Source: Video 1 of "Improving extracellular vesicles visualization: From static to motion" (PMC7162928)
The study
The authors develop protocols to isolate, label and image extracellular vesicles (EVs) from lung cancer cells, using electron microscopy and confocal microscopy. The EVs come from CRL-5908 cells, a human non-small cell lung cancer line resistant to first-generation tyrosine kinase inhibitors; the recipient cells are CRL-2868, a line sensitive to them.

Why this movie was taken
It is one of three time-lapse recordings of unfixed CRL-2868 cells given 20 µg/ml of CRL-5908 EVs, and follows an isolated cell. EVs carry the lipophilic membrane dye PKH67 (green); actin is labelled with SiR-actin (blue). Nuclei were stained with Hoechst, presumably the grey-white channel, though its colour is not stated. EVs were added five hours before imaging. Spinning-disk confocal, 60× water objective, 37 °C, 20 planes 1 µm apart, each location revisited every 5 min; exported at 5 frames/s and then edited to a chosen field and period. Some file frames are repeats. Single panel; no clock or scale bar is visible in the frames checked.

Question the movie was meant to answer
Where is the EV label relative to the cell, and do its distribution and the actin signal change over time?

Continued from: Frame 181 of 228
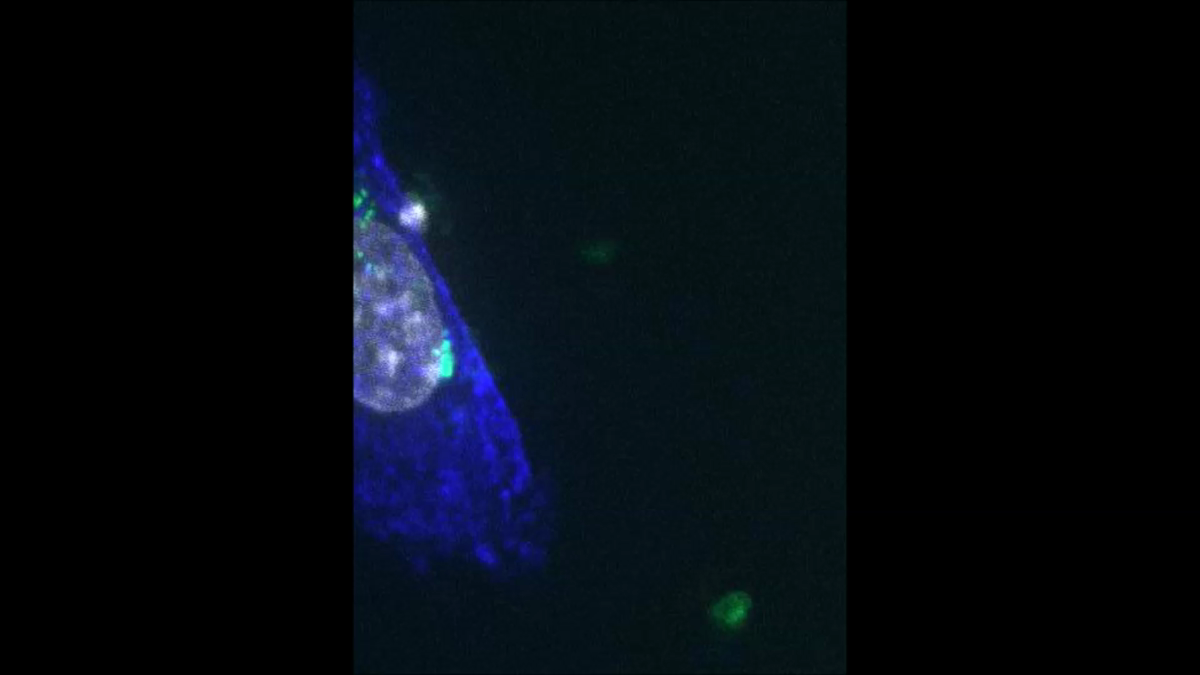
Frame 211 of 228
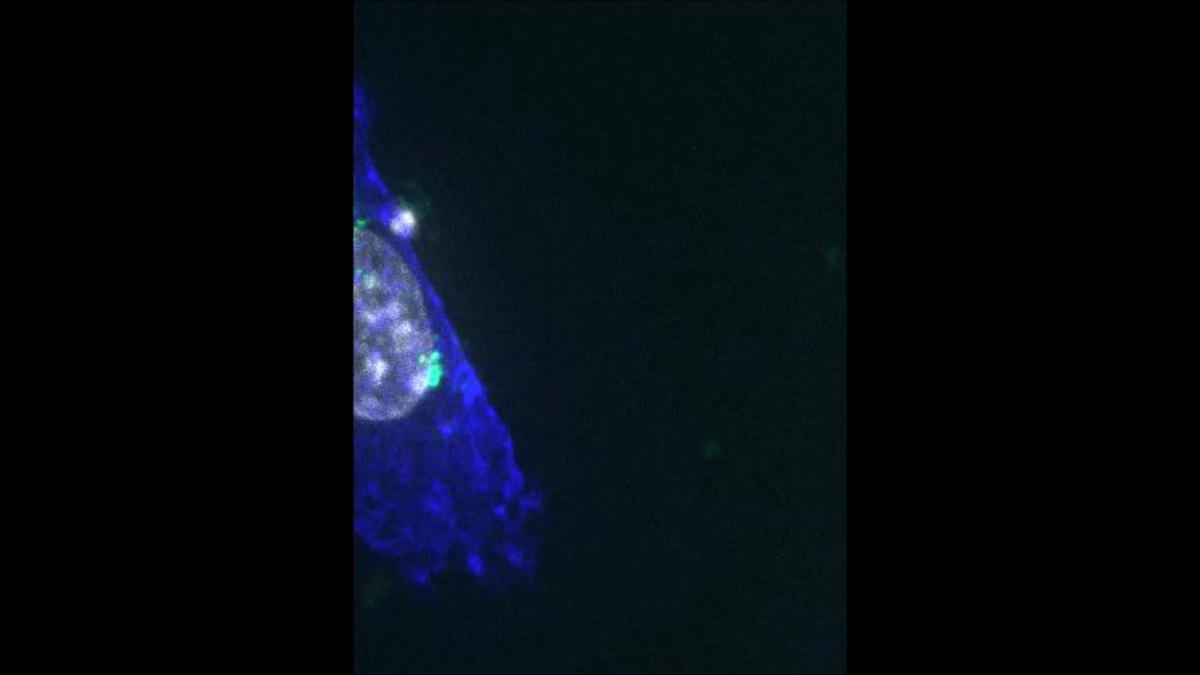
The cell holds its main EV-derived store in place against the nucleus. The PKH67 clump keeps a compact lower block with small spots above it and on its nuclear side; they look more distinct as the clump goes on shrinking and dimming, but the upper bead does not move away from the block. Fading dye is therefore the simplest reading, and real separation, rotation or a height change is not needed. Fewer puncta show above the nucleus, at least partly because the field edge cuts them off.

SiR-actin shows the lower cable end fraying further, with a short, faint projection becoming clearer at the corner, probably through local reorganisation of the margin. The bright foci on the lower margin persist and, in one step, shift by as much as the nucleus and DNA-bright body. If these foci are substrate adhesions, that shared shift favours a stage displacement over crawling.

The DNA-bright body and its faint label stay at the cable, and the actin-rich spot just inside the cable beside it is still there and looks larger. Free aggregates come and go without visible capture.

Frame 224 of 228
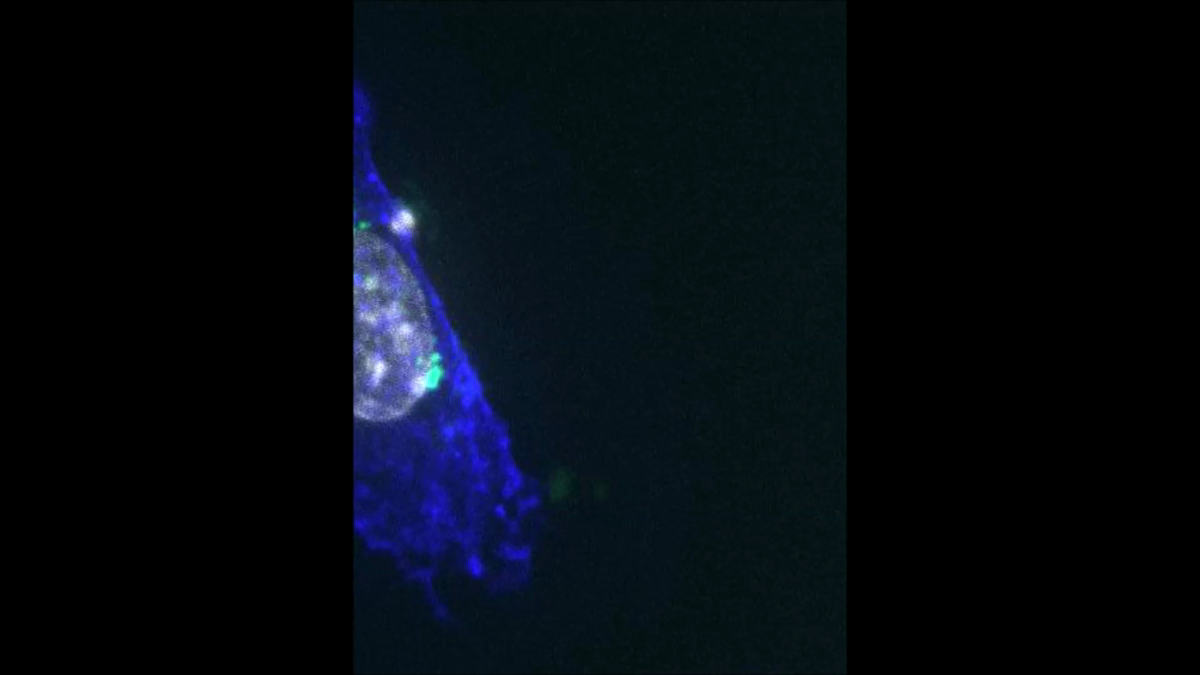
The cell puts out a thin actin-rich process from its lower margin while the rest of it stays almost still. SiR-actin first shows a faint extension below a bright marginal focus, then a longer, clearer strand, as that focus spreads into the strand's base. Because the nucleus, DNA-bright body and neighbouring foci hold position, drift does not explain it. Little margin withdraws around it, so a filopodium-like protrusion built by actin polymerisation is more likely than a retraction fibre, although an existing fibre could be coming into focus. At the lower corner another focus lengthens into a short bar, probably further bundling.

The EV-derived membrane does not take part: the PKH67 clump keeps its compact lower block and small upper spots at the same places on the nuclear edge. Free aggregates change place between time points, and one ends just outside the corner, but the process does not visibly touch or capture any.

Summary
This sensitive lung cancer cell holds membrane label from the resistant line's EVs in a few large perinuclear stores and many small, rearranging puncta. At frame 1, at least five hours after EV addition, the cell is already loaded. Uptake by endocytosis and sorting to late endosomes or lysosomes is likely from other work (in glia, PMC10313565), but neither was seen. Through frame 121, the large clumps reshape beside the nucleus while puncta regroup, probably through microtubule transport and docking. Two abrupt steps (frames 141 and 153) then shift nucleus, edge and margin together, most likely stage or field displacement, and carry much of the label out of the field. The remaining clump keeps its parts in place while it shrinks and dims (frames 153–224).

SiR-actin changes from a cable with a broad, thin margin (frame 1) to a bowed bundle (frame 91), then a frayed cable with bright marginal foci (frames 181–224). A thin process extends near frame 224. The file holds 37 distinct images, about three hours if each is the next five-minute time point, but cuts or skipped points cannot be excluded.

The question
The movie answers this partly. Most PKH67 label associated with the cell lies around or over the nucleus (frames 1, 91), with faint label at the surface and outside. Its distribution changes: puncta regroup through frame 121, and one clump goes from a crescent (frame 31) to a rounded form (frame 61) to a rod with a bead and side spot (frame 153). That clump, always in view, loses nearly half its bright area by frame 224. Bleaching is a likely reason; label in the cell of Video 2 also fades. Actin also changes, from cable and thin margin (frame 1) to bundle (frame 91) and then marginal foci (frame 224). The movie shows no clear entry or release, and no link between actin and EVs. It lacks an EV-free control, organelle markers and depth information, and label lost at the field edge cannot be counted as degraded or released.

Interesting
1. The DNA-bright body slides along the edge cable by nearly half a nuclear length (frames 1–117), then stops near the upper pole of the nucleus. On the way its dark-centred shell fades and it loses more than half its bright Hoechst signal, although the nucleus brightens. From about frame 123 an actin-rich spot lies just inside the cable beside it, and faint PKH67 lies outside. It may be an adherent apoptotic fragment that breaks up, collects EVs and is probed or engulfed by the cell. I am confident of the slide and fading, less of identity or engulfment; focus change could add to the fading. Annexin V, a plasma membrane marker and z-sections would test this.

2. One PKH67 store stays against the same part of the nuclear edge despite reshaping, next to a bright chromatin patch (frames 141–224). It may be tethered or wedged there, perhaps pressing on the nucleus. Its persistence is clear; tethering and any chromatin effect are guesses. LAMP1 and lamin markers, three-dimensional imaging and nocodazole would help.

3. SiR-actin brightens steadily from the start, by about half over the movie. Nuclear Hoechst rises by a similar fraction while the background stays flat, and actin signal also rises in the cell of Video 2. Slow probe loading, known for SiR-actin in chick embryos (PMC8303455), is therefore the likeliest cause of the brightness. The late marginal foci and thin process are real changes of pattern. EVs can induce filopodia in other cancer cells (PMC12803517), but one process without a control shows no such link. Compare LifeAct and paxillin in cells with and without EVs or SiR-actin.

